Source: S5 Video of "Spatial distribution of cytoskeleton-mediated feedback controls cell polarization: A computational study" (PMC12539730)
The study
The authors model how feedback between a signalling network (Ras, the lipid PI(4,5)P2, PKB) and the cytoskeleton affects cell polarity, and compare the models with perturbations of living cells.

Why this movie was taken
It is the PI(4,5)P2-lowering perturbation. Human HL-60 cells differentiated into neutrophil-like cells carry CRY2PHR-mCherry-INP54P, a light-recruitable 5-phosphatase, with the membrane anchor CIBN-CAAX. A 488 nm laser, applied globally, is used to bring cytosolic INP54P to the membrane and reduce PI(4,5)P2, which marks the cell rear in the models. Left panel, red: the mCherry-INP54P. Right panel, cyan: LifeAct-miRFP703, reporting F-actin, in the same field. Confocal, middle plane of the cells, no chemoattractant. One frame every 7 s, 304 frames; the printed clock (min:s) runs from 00:00 to 35:21. The laser is switched on at about frame 47 (roughly 5 min), and the label "488nm ON" is printed while it is on. Scale bar 5 µm.

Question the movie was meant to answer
Does recruiting INP54P to the membrane change the cell's shape, F-actin distribution or polarity, and if so how?

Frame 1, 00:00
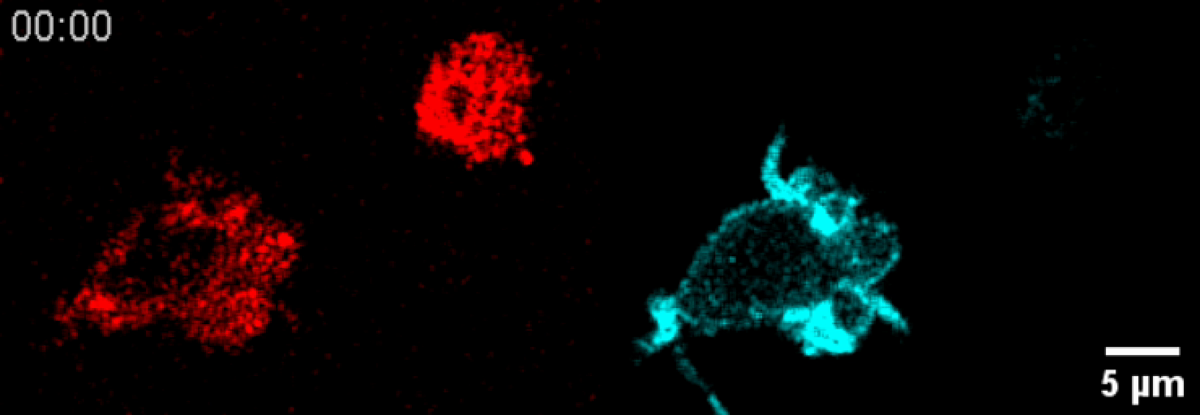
Differentiated HL-60 cells, like neutrophils, can polarize without an external cue. In the established picture, Ras and PI3K activity drive branched actin assembly at the front, while PI(4,5)P2-rich membrane and actomyosin contraction mark the back and sides, each region restraining the other. PI(4,5)P2 also helps tether the cortex to the membrane and regulates many actin-binding proteins. INP54P removes its 5-phosphate, but only where it can reach the membrane. Blue light will make CRY2 bind CIBN-CAAX all around the cell, testing whether losing this rear lipid everywhere frees the front programme, and whether polarity survives that.

The laser is still off, so this is the baseline. INP54P lies in the cytoplasm as grainy signal with no continuous membrane rim, and it spares a central region that is probably the nucleus. The LifeAct-expressing cell is already asymmetric: F-actin is concentrated in ruffles, curved folds and spikes at its broad end, the cortex along the body is thin, and the opposite end tapers to an actin-rich tip with a thin strand, probably a retraction fibre. That suggests a broad front with competing protrusions and a narrow rear, though only movement can confirm it. The neighbour carries abundant INP54P but little LifeAct, so its actin can hardly be read.

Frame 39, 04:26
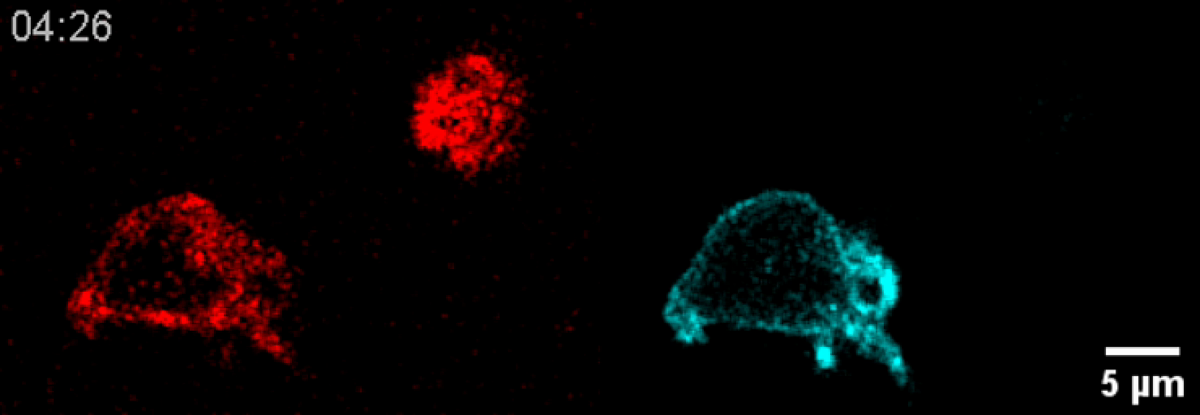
The cell keeps its polarity without travelling: its front repeatedly builds and withdraws protrusions while the body stays almost in place. From the broad end it pushes out a large, cytoplasm-filled lobe by 02:13, with F-actin strongest along the lobe's outer edge and tip. The lobe then rounds, shrinks to a small patch by 03:44 and is gone by 04:26, through retraction or by leaving the focal plane. Local actin assembly probably drives it out, and without a gradient to stabilise it, contraction or competing protrusions win. The F-actin rings near the front are probably ruffles or macropinocytic cups cut across, and fewer remain now.

The narrow end is active too. Its first strand disappears, then another extends in a new direction by 02:13 and shortens. This one contains INP54P and lengthens without the body moving away, so "retraction fibre" now looks doubtful.

INP54P still forms no continuous rim, and the neighbour stays round. Protrusion turnover is therefore baseline behaviour; recruitment must change more than that.

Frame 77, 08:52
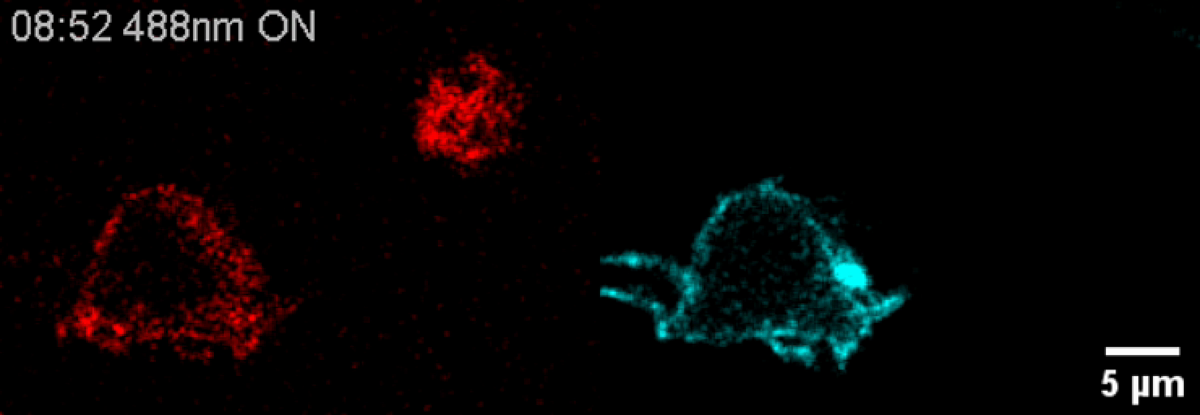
The cell brings INP54P to its membrane within about the first minute of light. Before 05:22 the phosphatase is densest roughly 0.6 µm inside the F-actin cortex, as a cytoplasmic protein would be; by 05:50 its peak coincides with the cortex and exceeds the cytoplasm just beneath, about 1.4-fold by 07:00 and 1.8-fold by 08:52. The speed and the match to the light's onset fit CRY2 binding CIBN-CAAX. The general dimming is another matter: it begins before the light, and the neighbour's section shrinks too, so upward focus drift probably contributes as well as bleaching. PI(4,5)P2 itself is not reported. The neighbour shows no clear rim and stays round; it may lack enough anchor.

F-actin still concentrates on the original front, which sends up a thin projection by 06:39, loses it by 08:10, and condenses its ruffles into a compact patch. A lobe beside it swells by 07:21, then collapses into folds, much like baseline turnover.

The narrow end fires repeatedly. It puts out a short strand at 05:15, just before the light, and another at 06:11-06:32, blunts by 07:49, then extends two F-actin-rich arms by 08:52, possibly the edges of one cup or sheet. Lower PI(4,5)P2 could be relaxing rear inhibition, but activity here predates the light, so the arms count as a response only if they persist.

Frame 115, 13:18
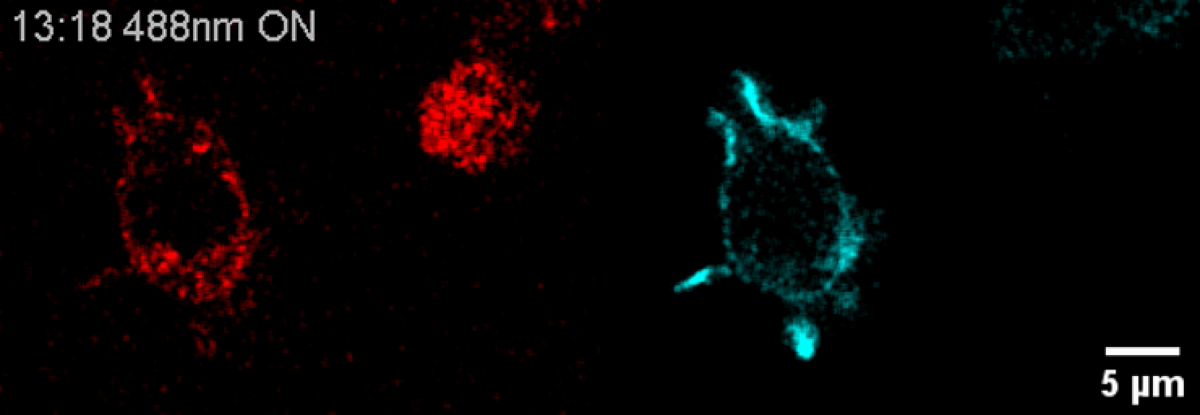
The cell loses its single front-to-rear axis and now assembles actin at several sites around its edge. The two arms at the old narrow end fold into an F-actin-rich lobe that lasts until about 10:45, then shrinks to a thin strand by 11:40, so that end did not become a stable second front. On the old front, an F-actin ring, probably a cup or ruffle in cross-section, sends out two long, thin projections by 11:05, which are then withdrawn. The wide base draws in and the body is nearly oval by 12:36. The formerly quiet dome then protrudes, and by 13:18 carries several F-actin-rich projections while actin patches persist elsewhere.

The body moves about 4 µm toward that dome, its first clear displacement. Part of the rounding is probably optical: the neighbour's section also shrinks to its smallest around 12:00-12:45, so the plane is high in the cells, and patches that look detached probably connect below it.

INP54P stays on the cortex, about 1.6 times the signal just beneath. Lower PI(4,5)P2 may be weakening inhibition at the rear and sides, letting actin sites arise anywhere. The change exceeds the baseline lobe turnover, but spontaneous reorientation remains possible, and none of the sites yet wins.

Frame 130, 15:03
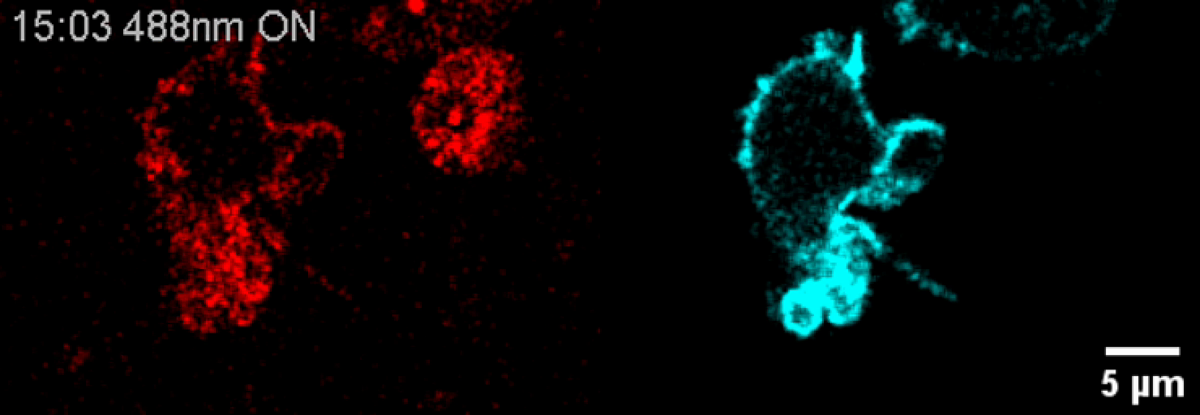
The cell is regrouping its scattered actin sites into a few larger, longer-lived structures, still without settling on one front. A flank arm shoots out by 13:32, then thickens and shortens, while the dome's projections give way to a smoother cap with small spikes. At the opposite end, the seemingly isolated patch resolves by 14:14 into F-actin-rich rings on a lobe joined to the body, supporting an out-of-plane connection. These rings persist to 15:03 and are probably ruffles or macropinocytic cups in section. The sudden F-actin brightening may partly reflect a focus shift.

From 14:14 a flank spike lengthens, a flap appears beneath it, and by 15:03 they border a rounded pocket that INP54P also outlines. Two edges converging around a gap suggest a cup more than a bleb.

The lobe's strong INP54P probably reflects cytoplasm excluded from the nuclear region, not local recruitment. Sustained ruffling at one end and the flank fits weakened inhibition by PI(4,5)P2, though cups may also have formed before illumination.

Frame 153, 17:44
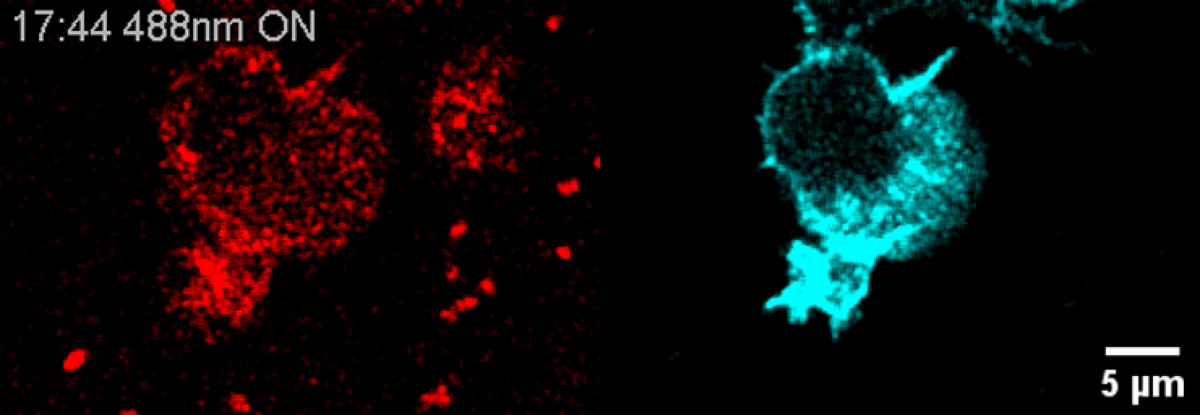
The cell keeps remodelling its flank in short bursts, then shows a broad sheet there while the actin-rich end persists. By 15:31 the flank pocket has become a blunt, F-actin-edged lobe continuous with the body, and the F-actin line across its base is gone. With no internal vesicle visible, a cup is unlikely; a bleb or ordinary lobe re-forming its cortex fits at least as well. The lobe draws in by 16:20, while patches and spikes come and go on both flanks.

A faint sheet is already present beneath a flank spike at 17:30. At 17:37 it suddenly appears 4-5 µm wider and full of speckled F-actin and INP54P, just as debris on the substrate snaps into focus. Growth of that size within 7 s, at roughly 40 µm/min, would be far faster than actin-driven protrusion, so the focal plane has most probably dropped to a thin, adherent sheet that was already there. Its edge does continue outward by 17:44, so protrusion is real, but its start cannot be timed. F-actin throughout it, without a separate old cortex, favours a spreading sheet over a bleb.

From here the section lies near the substrate, where flat sheets show; any earlier sheet would have been missed in the higher plane.

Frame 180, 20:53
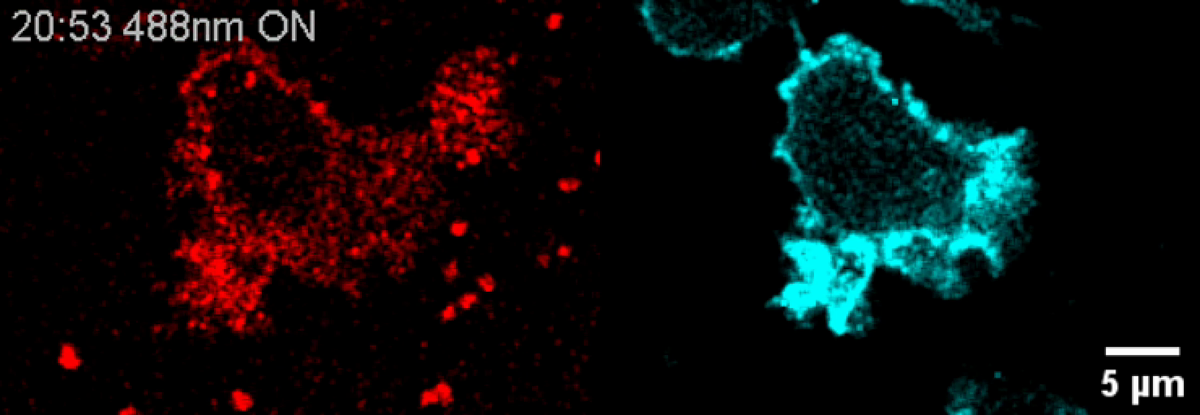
The cell now keeps two active actin regions: the original actin-rich end, which ruffles throughout, and the new flank, which completes one full round of advance and withdrawal and then advances again. With the plane now steady near the substrate, the flank sheet pushes out about 5 µm between 17:44 and 18:40, roughly 5 µm/min, a speed actin assembly can produce, and the cell's footprint grows with it. This is therefore a true broad front, F-actin-filled to its edge. By 18:47 it has narrowed into a lobe reaching the round neighbour, and by 19:50 its face lies about 3.5 µm back, blunt and lined with strong F-actin. That face draws concave between two spiky corners by 20:18, suggesting cortical tension between sites of assembly or adhesion.

By 20:53 a paler, speckled fringe extends beyond an F-actin band near the former edge. This could be a bleb leaving its old cortex behind, but F-actin throughout the fringe makes a thin sheet or ruffle more likely. INP54P outlines the body more clearly from 19:50, consistent with continued recruitment. Repeated activity on the same flank would fit weakened lateral inhibition, although contact with the neighbour may also influence it. Polarity remains multi-sited.

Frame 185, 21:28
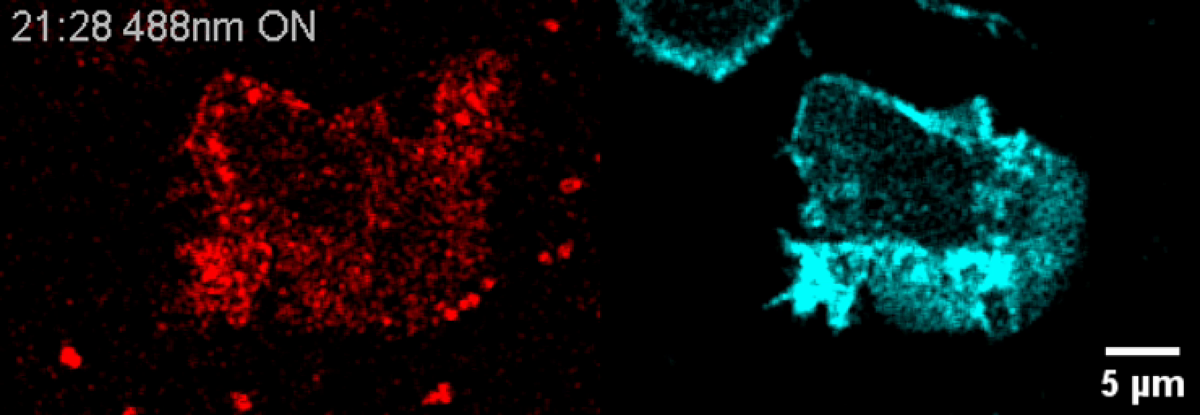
The cell is converting its new flank into a broad, fan-like front, its most coherent protrusion since illumination began. The speckled fringe advances in every frame, moving about 3-4 µm in 35 s, while its lower lobe spreads and the notch between them largely fills by 21:28. F-actin extends to the smooth outer edge throughout, so an actin-filled sheet now fits better than a bleb. The dense band at the former edge breaks up, with strong F-actin left mainly at its corners, probably as old cortex is disassembled or reorganised into the protrusion.

Meanwhile the opposite dome draws in by 2-3 µm and loses its beaded rim, and its side cortex straightens into a bright line by 21:21, probably under tension. Front extension with retraction opposite suggests a new axis and perhaps the start of movement. The original actin-rich end persists, however, so polarity is not yet singular. Lowered PI(4,5)P2 could favour such a wide front, but INP54P shows no enrichment there that would explain why this flank was chosen.

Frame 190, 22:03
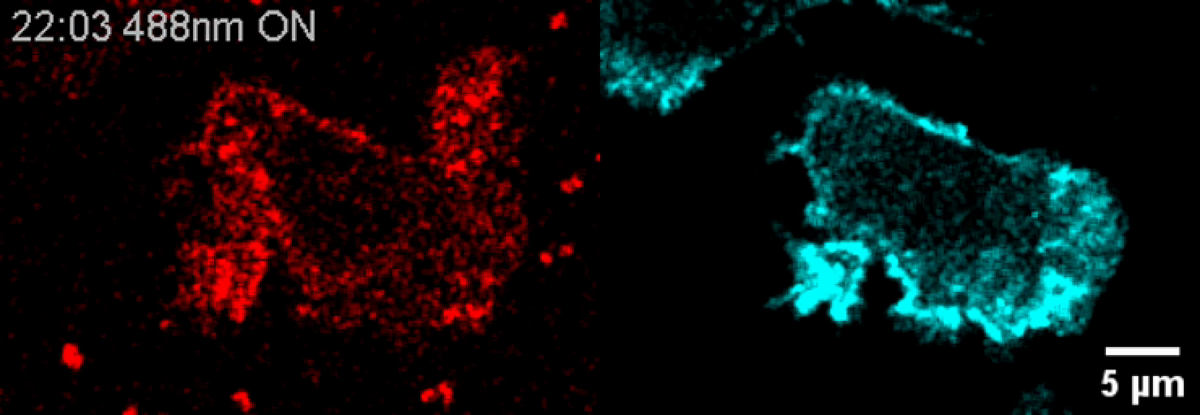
The cell stretches its body into this second flank front while the opposite dome stays in place, so an axis is forming but the rear has not yet followed. The fan advances another 3 µm in 35 s, and the F-actin-poor interior extends after it as the old dense band clears. F-actin re-forms just behind the outer edge by 21:56, so old cortex is being dismantled while new network builds ahead. On the flank facing the round neighbour, a spike flattens into the tense-looking cortex.

The fan's lobe away from that neighbour changes from a diffuse sheet to a sharper, F-actin-lined margin by 21:56, probably as protrusion there stops and cortex consolidates. A gap opens between it and the original actin-rich end, which stays put, joined to the body by an INP54P-containing strip. That end may be becoming an adherent, lagging side rather than a competing front. The dome moves less than 1 µm, so the cell is stretching more than translocating.

INP54P shows no enrichment along the fan. Global PI(4,5)P2 loss could therefore permit a front while actin feedback selects its site; polarity may be re-forming along a new line.

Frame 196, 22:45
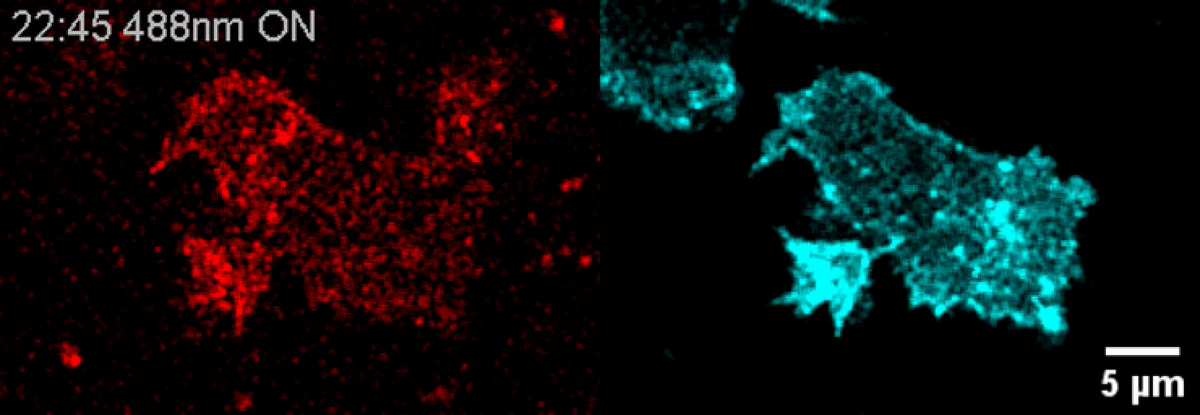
The cell withdraws its second flank front before it becomes a lasting axis. The fan stops advancing by about 22:17. A notch opens beside one corner, the remaining sheet narrows to a lobe, and the outer edge draws back 2-3 µm by 22:45, leaving a jagged margin with F-actin-rich points. Assembly probably fails along most of the edge while contraction pulls back what adhesion does not hold.

F-actin patches spread across the body by 22:45. These are most likely ventral cortical or adhesive actin brought into view as the focal plane dips: substrate debris dims at the same moment, another cell's interior brightens too, and INP54P fills the formerly dark nuclear region. The edge began withdrawing earlier, so the retraction itself is real.

The original actin-rich end stays put, becomes spikier and keeps a thin F-actin link to the body, fitting an adherent remnant. The dome side lengthens a pointed arm. Lowered PI(4,5)P2 may permit fronts readily without stabilising any one.

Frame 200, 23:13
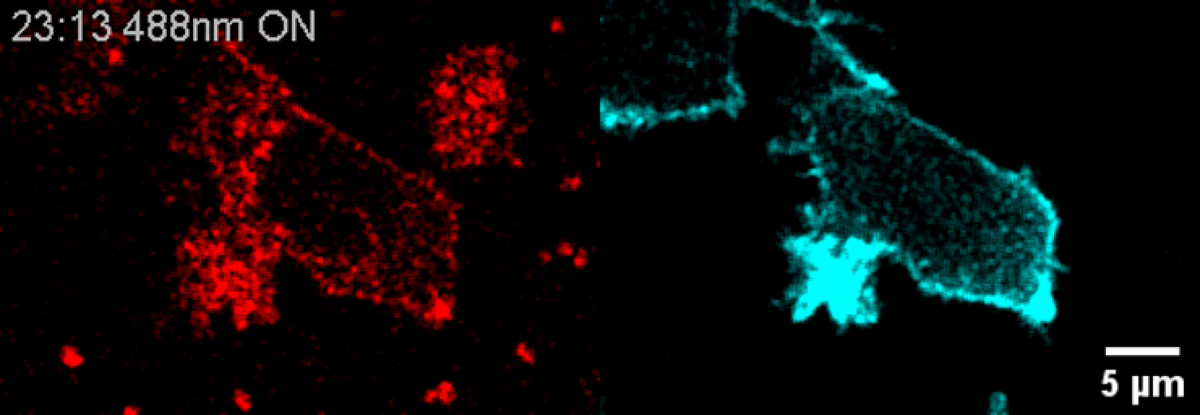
The cell keeps withdrawing its fan and bounds what remains with a smooth cortex. Between 22:45 and 23:13 the face draws back another 2-4 µm, most on the side toward the round neighbour, while the F-actin-dense far corner retreats only about 1 µm. The face therefore tilts about that corner, as cortical tension against a local adhesion would produce. Its spikes give way to a smooth edge.

Some of the apparent reorganisation is optical. The scattered F-actin patches fade by 22:59 and a continuous cortical line emerges by 23:06. The adjacent LifeAct cell also loses its interior texture, the round cell's INP54P brightens, substrate debris returns and the dark nuclear region reappears. The focal plane has therefore probably risen back to roughly where it was before 22:45, so those patches were mainly ventral actin, not new assembly.

Within this section, INP54P traces a thin line along the straight flank, supporting continued membrane recruitment. The original actin-rich end persists, broadens and is bridged to the body by F-actin. The dome's pointed arm disappears, while an F-actin-lined edge continuous with the flank appears beyond the dome; this could be new protrusion or a higher part of the cell entering focus. No single front wins.

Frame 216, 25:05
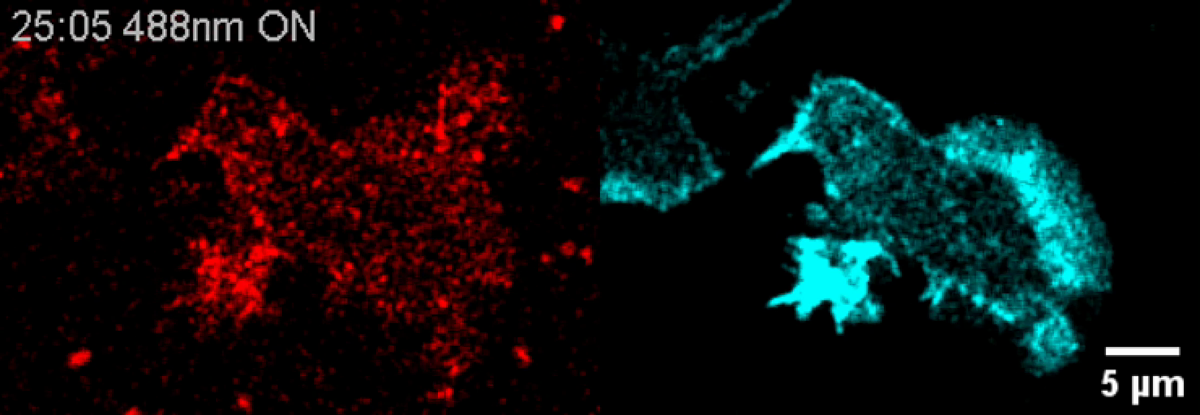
The cell re-ignites protrusion on the same flank and builds a third broad front there. Until about 23:48 that end narrows and sprouts spikes, its face now about 6 µm behind the second fan's peak; by 24:09 some spikes have thickened into wedges and the cortex at the far corner has widened. A speckled F-actin fringe spreads from that corner from 24:16-24:30, surrounds the end by 24:44, and forms a fan advanced some 5 µm by 25:05, reaching the round neighbour. The condensed corner dissolves into this sheet, so even if it anchored the earlier retraction it probably also seeded assembly.

F-actin reaches the fan's smooth edge, with a denser band behind, favouring a sheet over a bleb. The margin on the side of the original actin-rich end meanwhile becomes spiky, and the opposite dome, smooth until 24:44, draws into a tapered arm, perhaps a forming rear. The original actin-rich end loses its visible F-actin link.

INP54P now fills the nuclear region and debris dims, suggesting a lower focus, which could also hide that link. Rapid, repeated firing here fits an excitable network with a lowered threshold, though no INP54P enrichment selects this flank.

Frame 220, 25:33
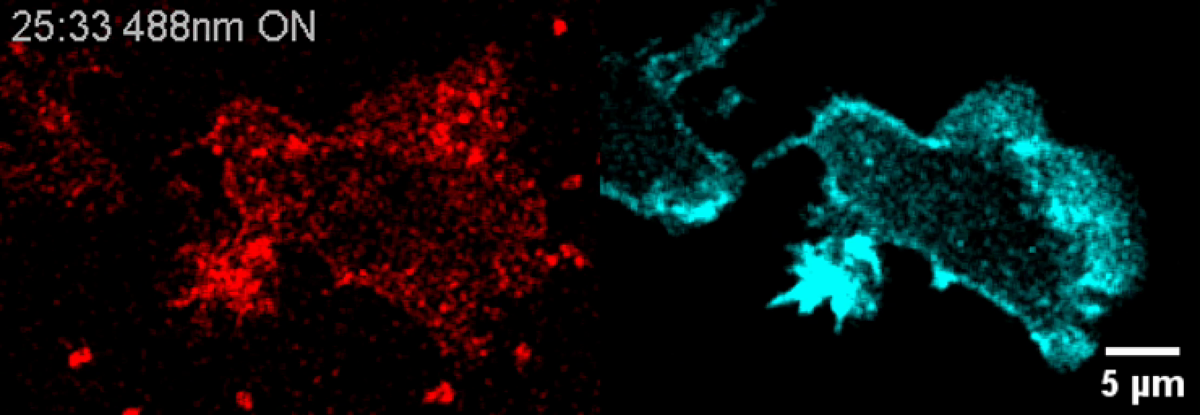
The cell carries its third front forward and stretches its body into it, while the dome end draws in as a rear would. The fan advances about 2 µm in 28 s. The dense F-actin band behind its edge breaks into patches by 25:26, and F-actin-poor cytoplasm extends between them, so the older network is probably disassembled as the body follows. The cell's footprint is now the largest of the movie so far, well over twice its area just before illumination, although the earlier section lay higher in the cell.

The sheet also splits: the lobe toward the round neighbour rises about 2 µm while a notch forms by 25:26-25:33. INP54P places the neighbour about there, so contact may be blocking the sheet locally, although failed assembly could also divide it.

Behind the fan, the spiky margin smooths into a thin cortical line with one knob, probably under tension. The dome draws in about 1 µm while its arm tip stays put and thins, as a retraction fibre would. An INP54P-containing strip still joins the original actin-rich end to the body, so its missing F-actin link did not mean detachment. Lowered PI(4,5)P2 still permits front-rear organisation, but its persistence remains untested.

